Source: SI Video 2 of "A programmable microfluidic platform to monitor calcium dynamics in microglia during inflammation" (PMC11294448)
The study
The authors build an automated microfluidic chip (CAM-μTAS) with a cell culture chamber and an adjacent cytokine chamber, separated by a Quake valve that can be opened or closed. They use it to image calcium in BV2 cells, a mouse microglia line, exposed to a gradient of inflammatory signals, and compare it with a conventional perfusion system.

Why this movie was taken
It shows the calcium imaging on the chip. Cells adhered overnight and were loaded with Calbryte 520-AM (green, brighter when intracellular calcium rises). The neighbouring chamber held IL-1β, IL-6, TNF-α and ATP (200 µM); recording started when the valve was opened, letting these reach the cells. Single fluorescence panel, images at 1 s intervals for 10 min; printed clock 0 to 600 s. Scale bar 50 µm. The frames do not label the valve or which side the source is on, and the objective used is not certain.

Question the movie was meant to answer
Does calcium change in the cells after the valve is opened, and if so, when and in which cells?

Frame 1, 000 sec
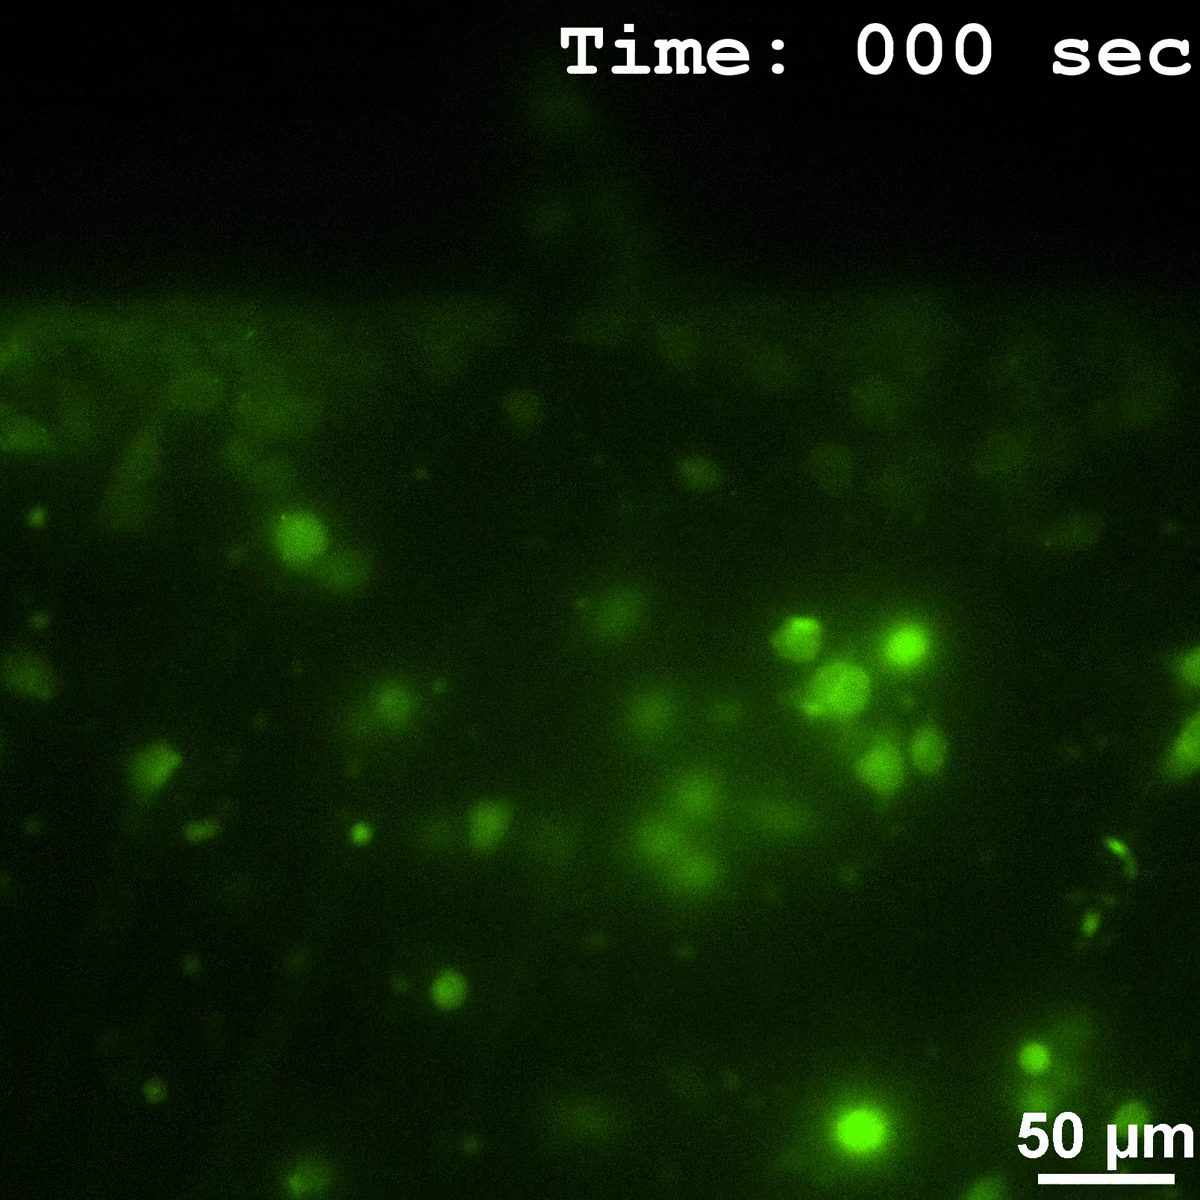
These are BV2 microglia, the immune-type cells that read ATP as a sign of nearby damage. At rest, pumps keep cytosolic calcium near 100 nM by exporting it or storing it in the ER. In microglia generally, ATP opens P2X channels, letting calcium in within seconds, and activates P2Y receptors, which release ER calcium through Gq, phospholipase C and IP3; emptied stores then trigger further entry. IL-1β, IL-6 and TNF-α act mainly through slower kinase and transcriptional pathways, so an early rise would more likely come from ATP. ATP is also the smallest ligand and should diffuse ahead of the cytokines, probably making response time depend on distance from the valve.

At time zero the cells give a patchy baseline. A cluster of rounded cells, mostly 15–20 µm across, and a few isolated round ones are bright, while cells near the chamber's apparent edge are faint and some look spread. Because Calbryte 520 is read at one wavelength, brightness combines calcium with dye loading, cell thickness and focus; blurred cells probably lie at other depths. The brightest round cells could be thick, heavily loaded or already high in calcium, perhaps from stress. One frame cannot separate these, so each cell must be judged against its own starting signal.

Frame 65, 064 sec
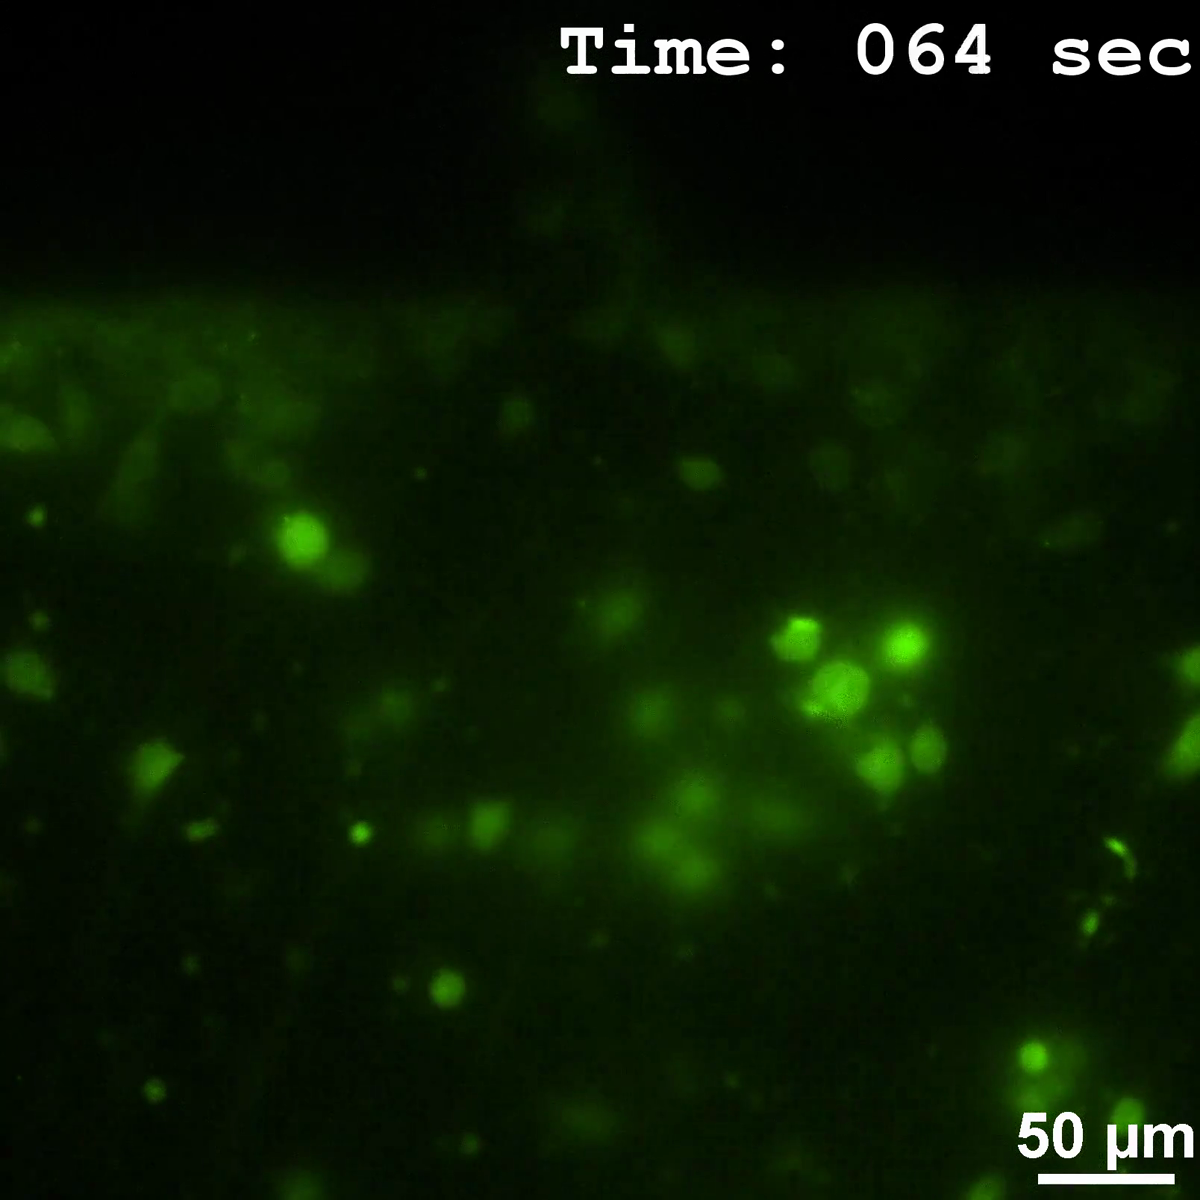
The microglia respond to the opened valve as a front. For the first 20 s the attached cells hold steady, so the stimulus needs time to arrive. Cells in the faint strip beyond the chamber edge brighten at 20–22 s, cells just inside its mouth by 24 s, a cell about 120 µm away at 30 s, and a row about 200 µm away at 38–40 s. About two dozen cells join by 54 s, in a front advancing at roughly 10 µm/s, so the strip is probably the inlet. Some break the order, such as a cell at the far left that rises by 26 s. ATP carried by diffusion and flow fits, but BV2 cells can also relay calcium waves through released nucleotides at about 10 µm/s (PMC5553643).

The cells answer differently. Near the mouth calcium jumps within 2–4 s and decays over 20–40 s, while a cell about 65 µm inside the edge fires five spikes of 2–4 s, 6–10 s apart. In BV2 cells, ATP at or below 100 µM can evoke oscillations, attributed to P2X4 (PMC5083710); IP3-driven ER release could do the same. One cell at the near side of the bright cluster peaks at 44 s; most other bright round cells stay flat. The brightest isolated cell slides away from about 16 s at nearly 2 µm/s, probably carried by flow.

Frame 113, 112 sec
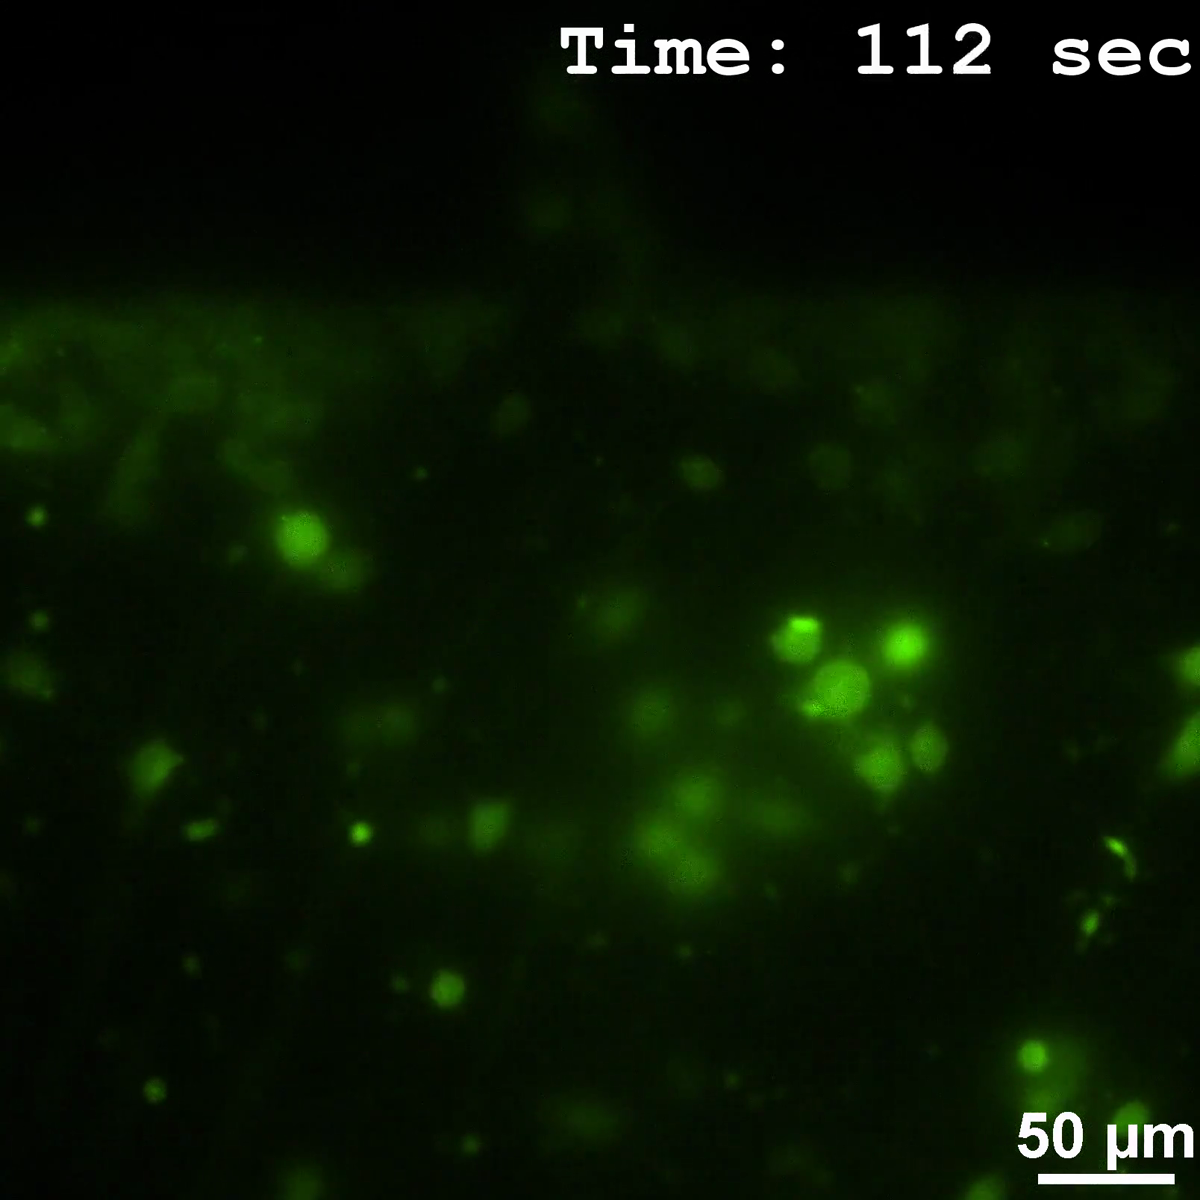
The first calcium wave is recovering, but many microglia fire again rather than settling. At the left side, a cell that was raised at 64 s falls back to a dim outline by 112 s, and the larger cell of the left pair declines from its plateau. PMCA and SERCA pumps are probably clearing the cytosol. Meanwhile the spiking cell about 65 µm from the edge fires at 76 and 104 s, now more weakly and further apart. A cell between the edge and the deep cluster rises again at 94 s, a deep-cluster cell at 92 and 106 s, and the cell at the near side of the bright cluster brightens again around 100 s. This repetition points to cells cycling on their own clocks, perhaps through store release and refilling or repeated channel entry, while stimulus remains around them.

Deep in the chamber, roughly 300 µm from the edge, a blurred cell brightens and recovers within about 8 s around 96 s without moving. Its position far from the inlet fits a late arrival of stimulus, although spontaneous firing is possible. The haze between cells fades faster than the brightest round cells, perhaps because inflow dilutes dye outside the cells. Those brightest cells mostly stay flat, which suggests heavy loading, persistently high calcium or poor health.

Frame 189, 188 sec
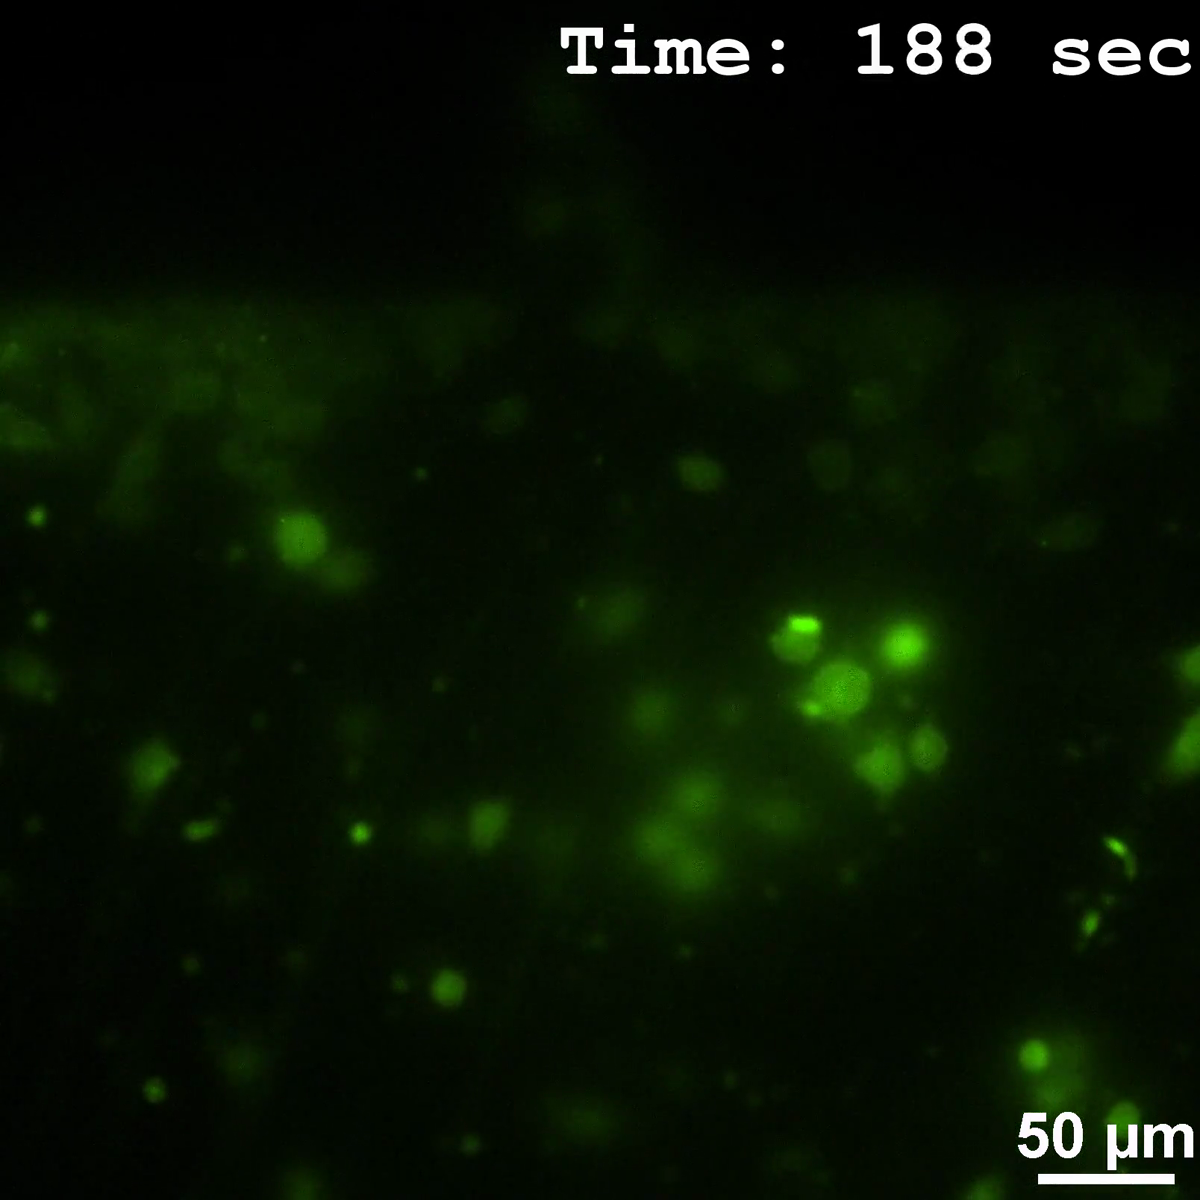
The microglia keep firing calcium pulses, now out of step with one another. The cell about 65 µm from the edge spikes at 130 and 138 s, two cells in the row about 200 µm deep rise again at about 122 and 144 s, and the smaller cell of the left pair swells and recovers more slowly around 144 s. Each cell probably follows its own cycle of channel opening or ER release and pump recovery, since no new front crosses the field.

One cell in the bright cluster, the one that peaked at 44 s, fires a third pulse at about 120 s. Its body then drops below its starting level while a small cap on one side stays very bright. Cytosolic calcium may be falling while dye is held in a compartment or bleb, though leakage of dye from the body would look similar.

A blurred cell left of the deep cluster lets go around 110–120 s and drifts steadily away from the edge, covering about 135 µm by 188 s. At about 2 µm/s this is far faster than microglia crawl, so weak flow from the inlet side probably carries it. The pulsing cells keep their places and outlines, so their changes are not cells drifting past.

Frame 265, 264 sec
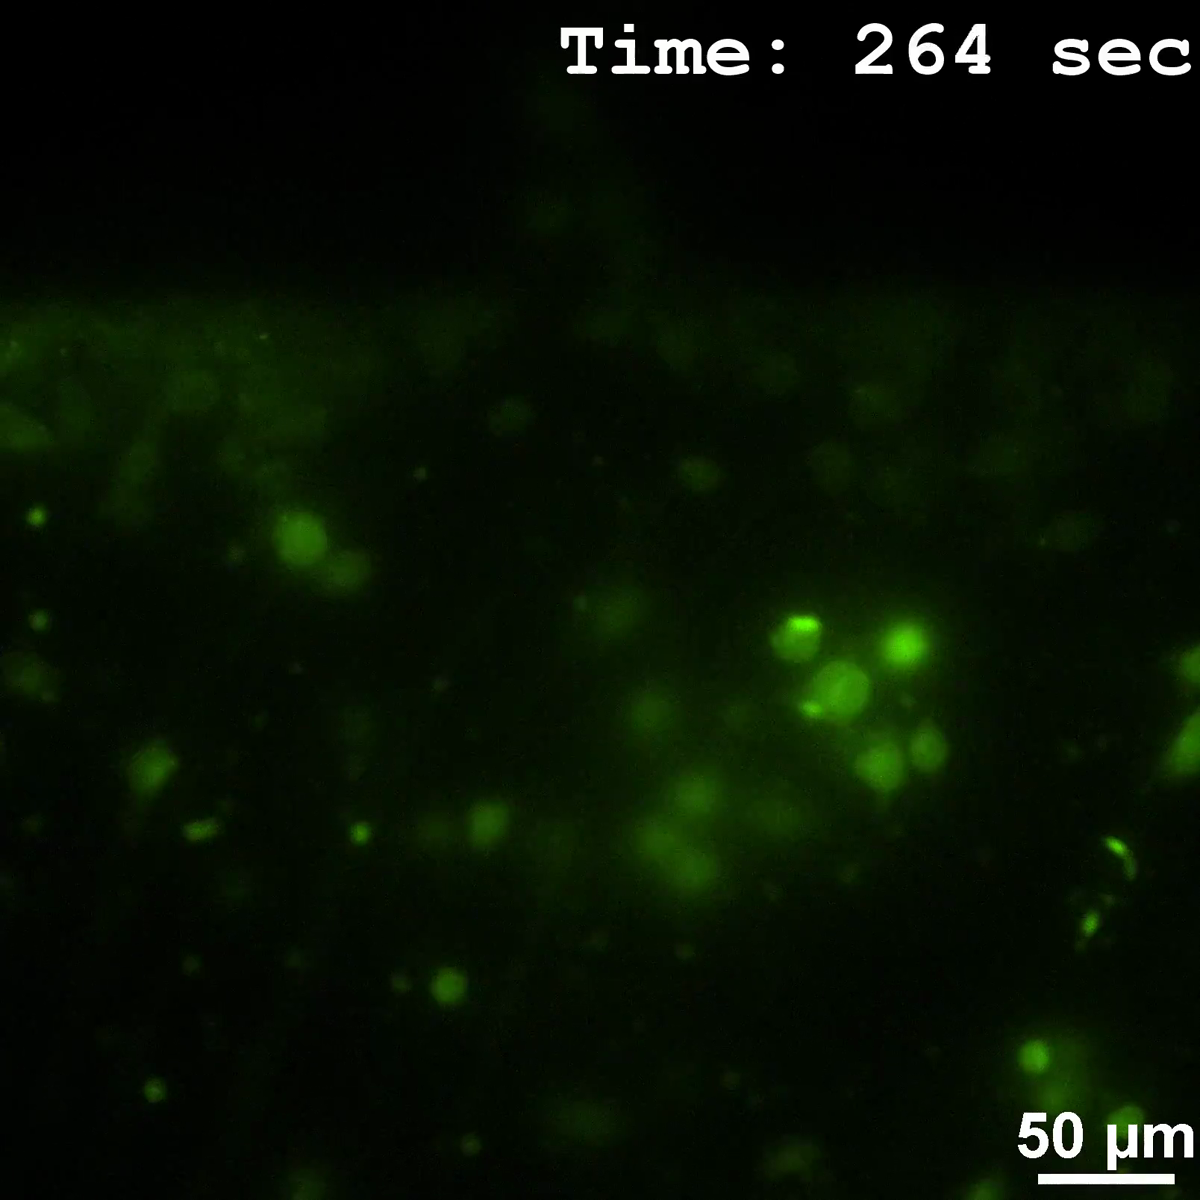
The microglia continue to pulse individually from 188 to 264 s, more sparsely than before. The cell about 65 µm from the edge, between the edge and the bright cluster, fires at 190, 216 and 246 s and falls back within a few seconds each time. A cell deeper in, short of the deep cluster, brightens at 194 s, and the smaller cell of the left pair goes through a slower rise and fall around 200 s. Pulses this brief cannot be dye loss; they need calcium to enter the cytosol and be pumped out again. Intervals of 26–30 s, against 6–10 s at the start, suggest weaker drive, perhaps from falling ATP, receptor desensitization or stores that refill more slowly.

The capped cell's cap stays bright while its body fades slightly, much as a neighbour does, which fits bleaching more than emptying of the cap. The drifting blurred cell leaves the field by about 212 s, still moving away from the inlet side at about 2 µm/s, so weak flow continues at least until then.

More than four minutes after opening, calcium activity is sparse but ongoing. This says little about the cytokines, whose main pathways need not raise calcium.

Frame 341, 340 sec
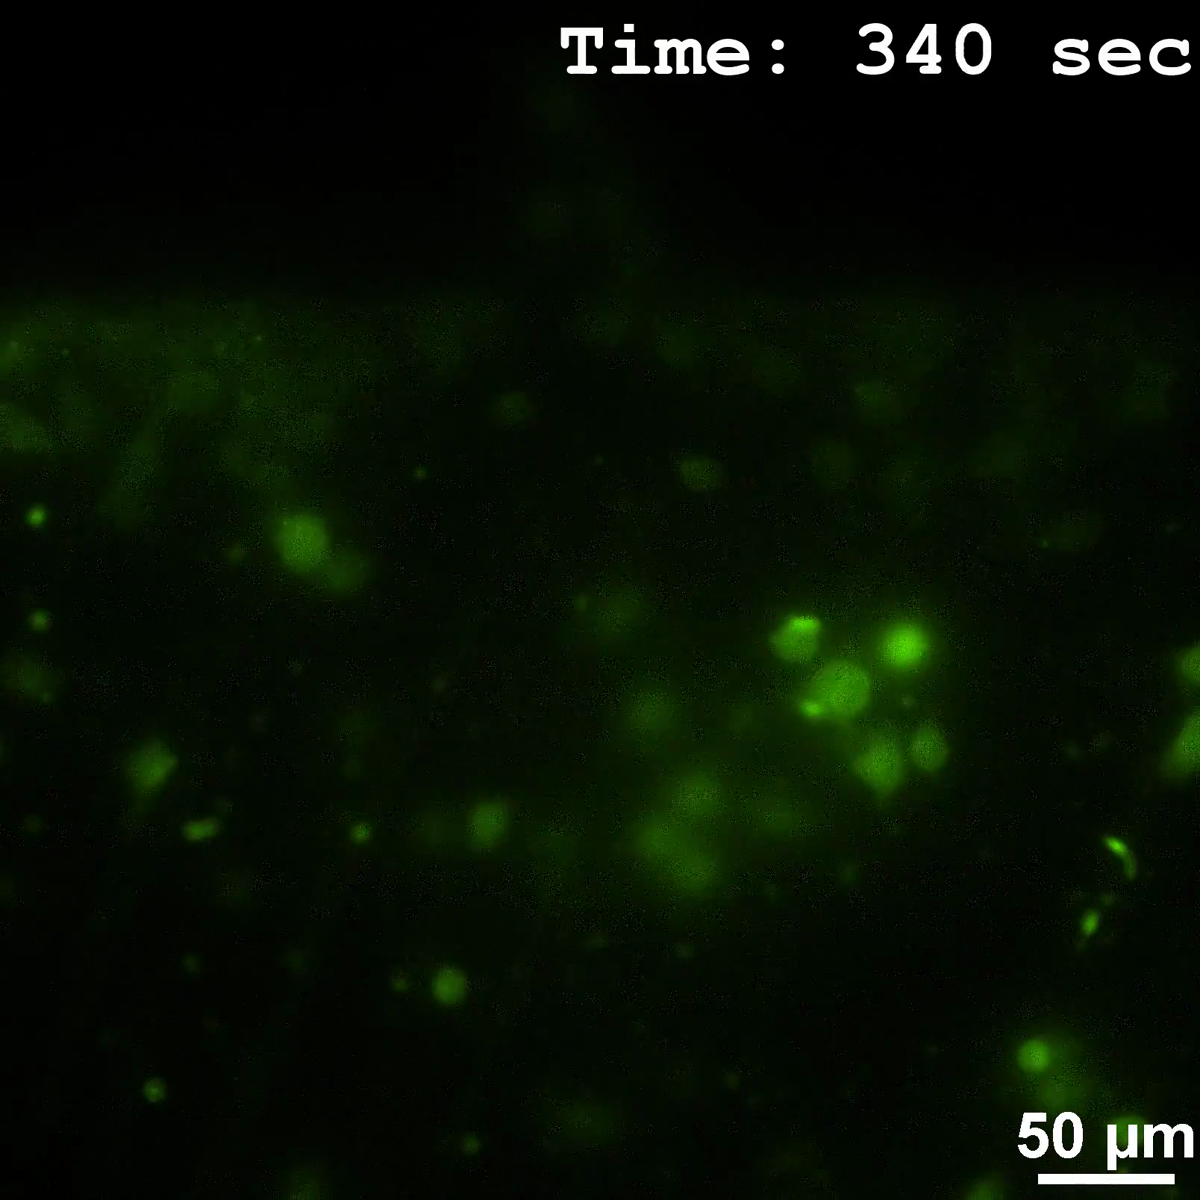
Individual microglia still pulse from 264 to 340 s, and one of the bright cluster cells joins in. A rounded cell at the deep side of that cluster rises by about a quarter in place at 294 s and recovers within about 10 s, so at least some bright cells are responsive, not saturated or dead. The cell about 65 µm from the edge fires at 296, 304 and 326 s; a cell at the far left rises around 278 s, and the smaller cell of the left pair around 266 s. The neighbours of each stay flat at these times, so these look like separate cellular cycles, not a new front.

No cell develops a sustained plateau. In BV2 cells, 1 mM ATP gives sustained calcium through P2X7, while 100 µM or less can also give oscillations attributed to P2X4 (PMC5083710). Brief repeated pulses therefore fit a low or diluted ATP supply, possibly lowered further by surface enzymes, although ER release or spontaneous firing could also produce them.

The capped cell's cap now loses about a fifth of its signal while its body stays about level, which fits slow loss of dye or calcium from a bleb or compartment. No loose cell visibly travels now, which leaves the flow unreported.

